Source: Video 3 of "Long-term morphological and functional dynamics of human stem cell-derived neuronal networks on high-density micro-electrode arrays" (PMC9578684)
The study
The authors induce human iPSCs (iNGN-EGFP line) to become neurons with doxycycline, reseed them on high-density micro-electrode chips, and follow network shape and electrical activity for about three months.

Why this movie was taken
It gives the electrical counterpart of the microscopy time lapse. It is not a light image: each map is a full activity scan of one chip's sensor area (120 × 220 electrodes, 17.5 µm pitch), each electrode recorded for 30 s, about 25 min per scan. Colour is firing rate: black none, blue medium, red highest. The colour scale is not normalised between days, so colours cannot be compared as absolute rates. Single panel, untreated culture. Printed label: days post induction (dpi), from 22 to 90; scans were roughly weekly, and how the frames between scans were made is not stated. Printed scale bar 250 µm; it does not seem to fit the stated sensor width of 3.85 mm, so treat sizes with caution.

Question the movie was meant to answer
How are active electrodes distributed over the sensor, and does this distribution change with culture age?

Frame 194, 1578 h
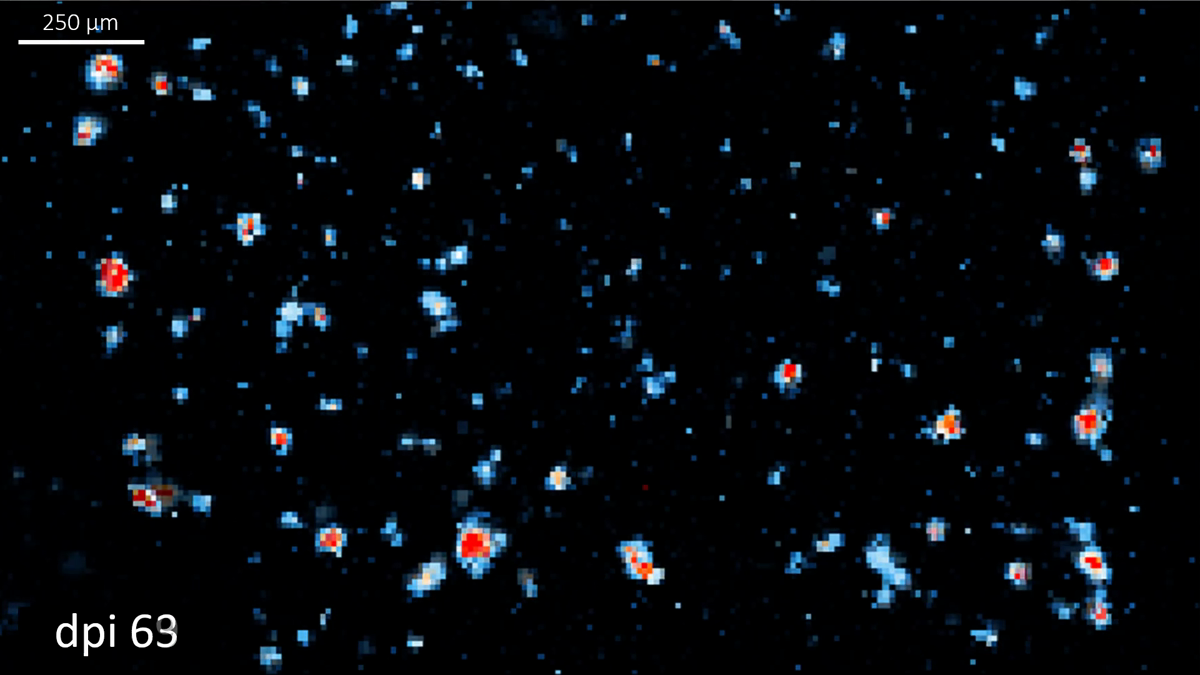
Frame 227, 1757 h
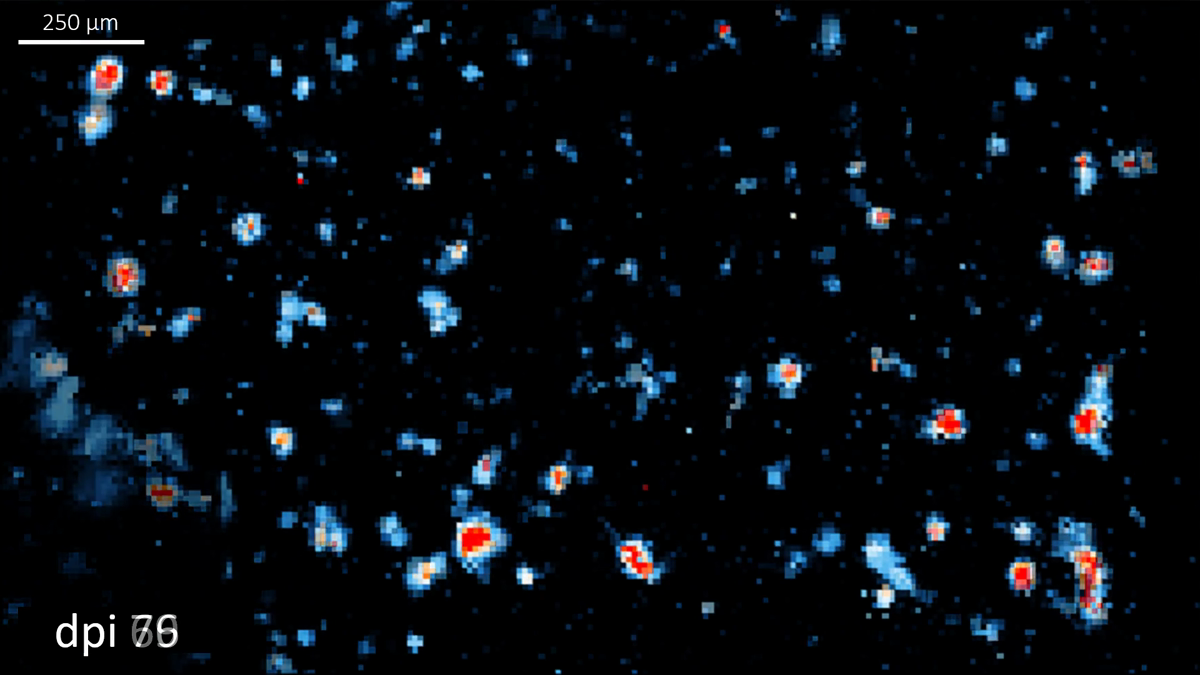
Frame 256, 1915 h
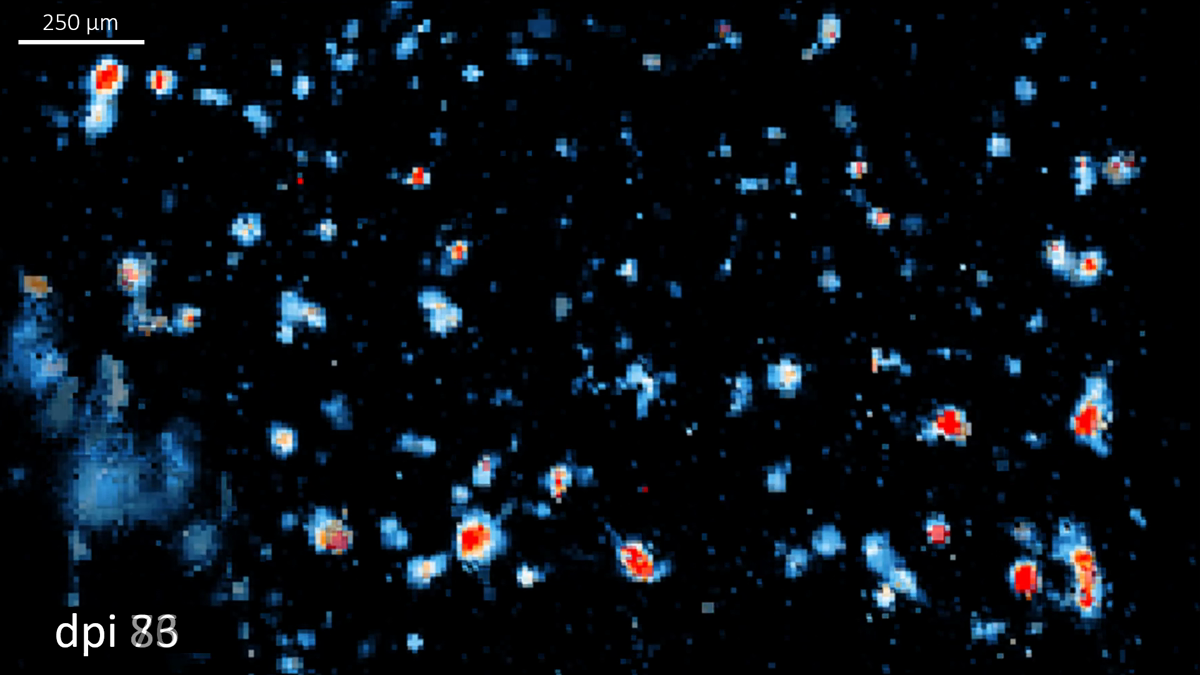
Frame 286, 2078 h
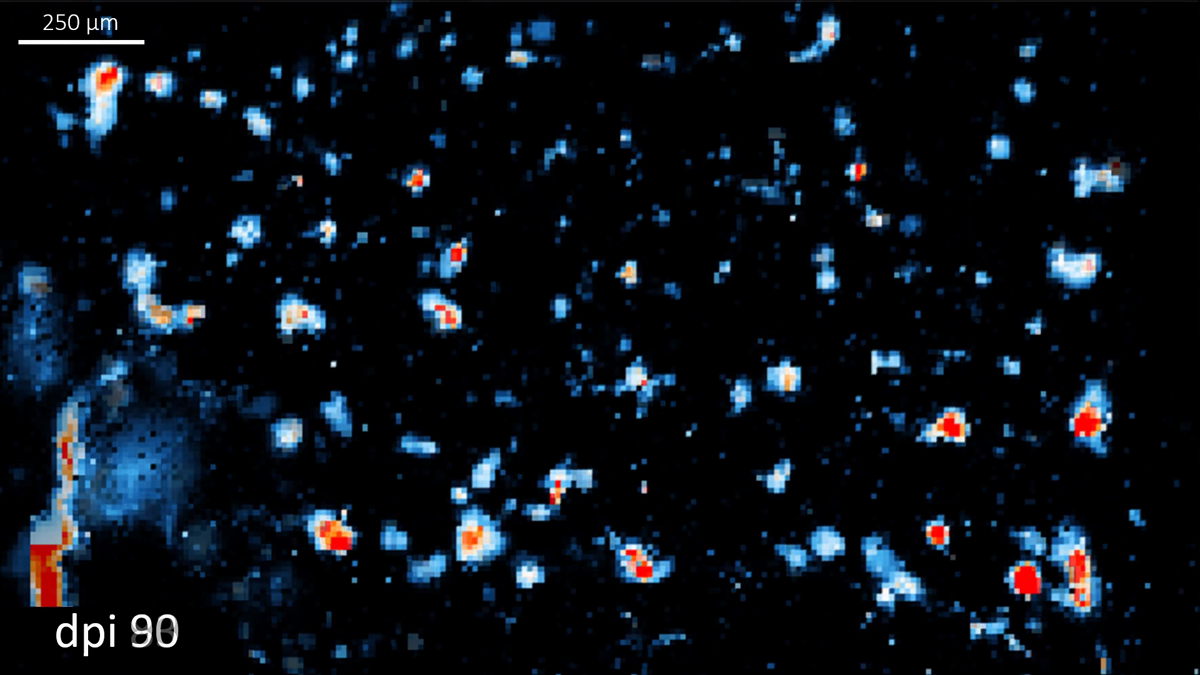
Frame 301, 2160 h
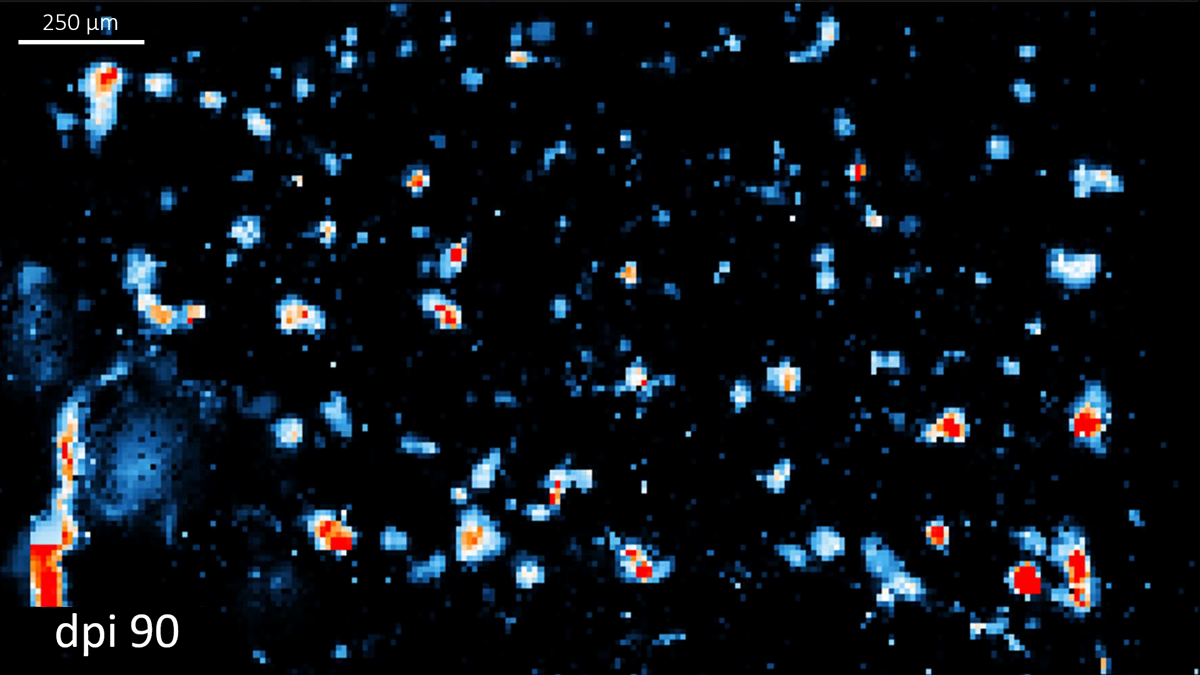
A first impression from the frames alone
Firing strands form a partial ring around the round patch, separated from it by a quieter gap. Seen: the fast streak runs along the left flank and bends over the upper side, while a broken line of weak active electrodes continues on the upper right; a darker gap lies between these strands and the upper part of the patch. Faint curved texture also appears inside the patch. The notes describe the streak and strands but not this enclosing geometry. Inference: this could be axons deflected around a dome-shaped aggregate, with the patch as its contact zone and the ring as its edge. The ring is incomplete and rests on one scan.

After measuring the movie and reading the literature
Firing arc lies within an overgrown cell mass
In one activity map an incomplete arc of firing does curve round a dim patch, but microscopy of the same chip shows patch, gap and most of the arc lying within one much larger green cell mass, so the arc is not shown to be the edge of a small round clump.

No stain, depth image or spike timing exists for this corner, so whether axons run along the arc, or whether a dome is hidden there, is untested.

What is seen: in the single dpi 90 activity map of one human neuronal culture, a fast streak and weaker strands bend round a dim patch, with a quieter gap between. Colour-derived rates are 0.19 for the patch, 0.04 for the gap, 0.44 for the streak, 0.06 for the weak upper-right arm. The arc covers 90-105 degrees at the patch centre, or 210 degrees when the centre may shift; 0 of 39 other clusters reach the latter. But 1 of 39 equals the fixed-centre arc, and 1 of 39 equals the corner at a stricter threshold. The arc is absent from 3 of 3 earlier scans. Its square lower end looks like an acquisition block, but the arc does not depend on it.

The first reader inferred axons deflected round a dome, with the patch as contact zone. Microscopy of the same chip shows instead one large EGFP mass over the corner. The two movies register to within an electrode. In 7 of 7 variants of edge threshold and shift, the streak lies 16-22 electrodes inside the mass edge, and the patch is well inside too; only the upper-right arm lies along the edge. Fluorescence shows no outline of the patch or streak. The ring is therefore not shown to be the rim of a round clump.

I infer a composite of activity inside and at one part of the rim of the mass, perhaps with the axon bundle that meets the mass near the top of the arc. This is the most likely reading, not a demonstrated one. Against it, activity does not generally follow the rim: it clearly does on 1 of 3 days tested, dpi 76, and not at dpi 69 or 90. Chance alignment is a serious rival, because this corner's map is almost redrawn each week (r 0.12, against 0.92 elsewhere).

The paper shows the mass in Figure 2A and Supplementary Figures 1 and 2, with bright material in the corner already at dpi 28, but in the passages read I found no discussion of the mass or the arc. Clusters, bundles and their effect on recorded activity in human neuronal cultures are known (PMC9581577). What is left as new is one layout in one scan. Its main use is as a caution: activity in this corner should be read against the microscopy.

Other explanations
1. Chance alignment of an inner streak with scattered weak electrodes: about 25%. For: 1 scan; absent in 3 of 3 earlier scans; fixed-centre and strict-threshold results matched by 1 of 39 controls; corner maps hardly correlate between weeks (r 0.12 for dpi 83-90, 0.92 elsewhere). Against: 0 of 39 controls reach the 14-bin arc found with centre search.
2. Axons deflected round a dome, patch its contact zone, ring its edge (first reader): about 12%. For: gap and partial arc are real. Against: mass edge does not coincide with the streak in 7 of 7 overlay variants; no round object or fluorescence outline. A dome hidden in the mass is not excluded.
3. Acquisition artefact for the whole arc: about 3%. The arc is curved and crosses electrode rows and columns; only the square lower block has straight edges, and removing it does not alter the arc.

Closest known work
PMC9578684 (source, opened): same chip; clusters joined by axonal bundles and activity maps that follow them. Mass and arc shown but not discussed.
PMC9581577 (opened), nearest outside paper: human iPSC neurons on MEAs self-assemble into mobile clusters joined by fibre bundles, and cluster formation changes firing. Same: thick clusters and bundles reshape recorded activity. Differs: standard MEA, no high-density map, no arc round a patch in the passages read.
PMC5021702 (opened): HD-MEA maps matched to stained rat neurons; signals from somata and from neurites >100 um away, 14% neuritic. Differs: sparse 2D culture.
PMC9474390 (opened): organoid slices on HD-MEA, many axonal signals; no rim or ring in passages read.
PMC12392918 (opened): organoid field potentials weaker at the periphery, possibly poor contact; no axon ring.
PMC10136157 (opened): Ngn2 neurospheroids on HD-MEA; no such geometry in passages read.
Left as new: only the particular layout, one partial arc and gap inside an overgrown mass in one scan.

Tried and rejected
Loose sector ring score: does not discriminate. Fluorescence-activity correlation in the corner: none (r = -0.08), although the same registration matches clusters elsewhere (0.79-0.86). General 'activity at the mass edge' rule: holds on 1 of 3 days and at 2 of 3 thresholds that day; at the lowest dpi 76 threshold activity was 22% at the rim, 28% at 25-50 px and 16% deeper. dpi 83 overlay: not used, since sampled Video 1 frames go from dpi 76 to 90. Tile artefact for the whole arc: rejected; block removal changes nothing. First attempt at the robustness run returned nothing and was rerun as checks. Absolute rates and propagation: not recoverable from the movie.

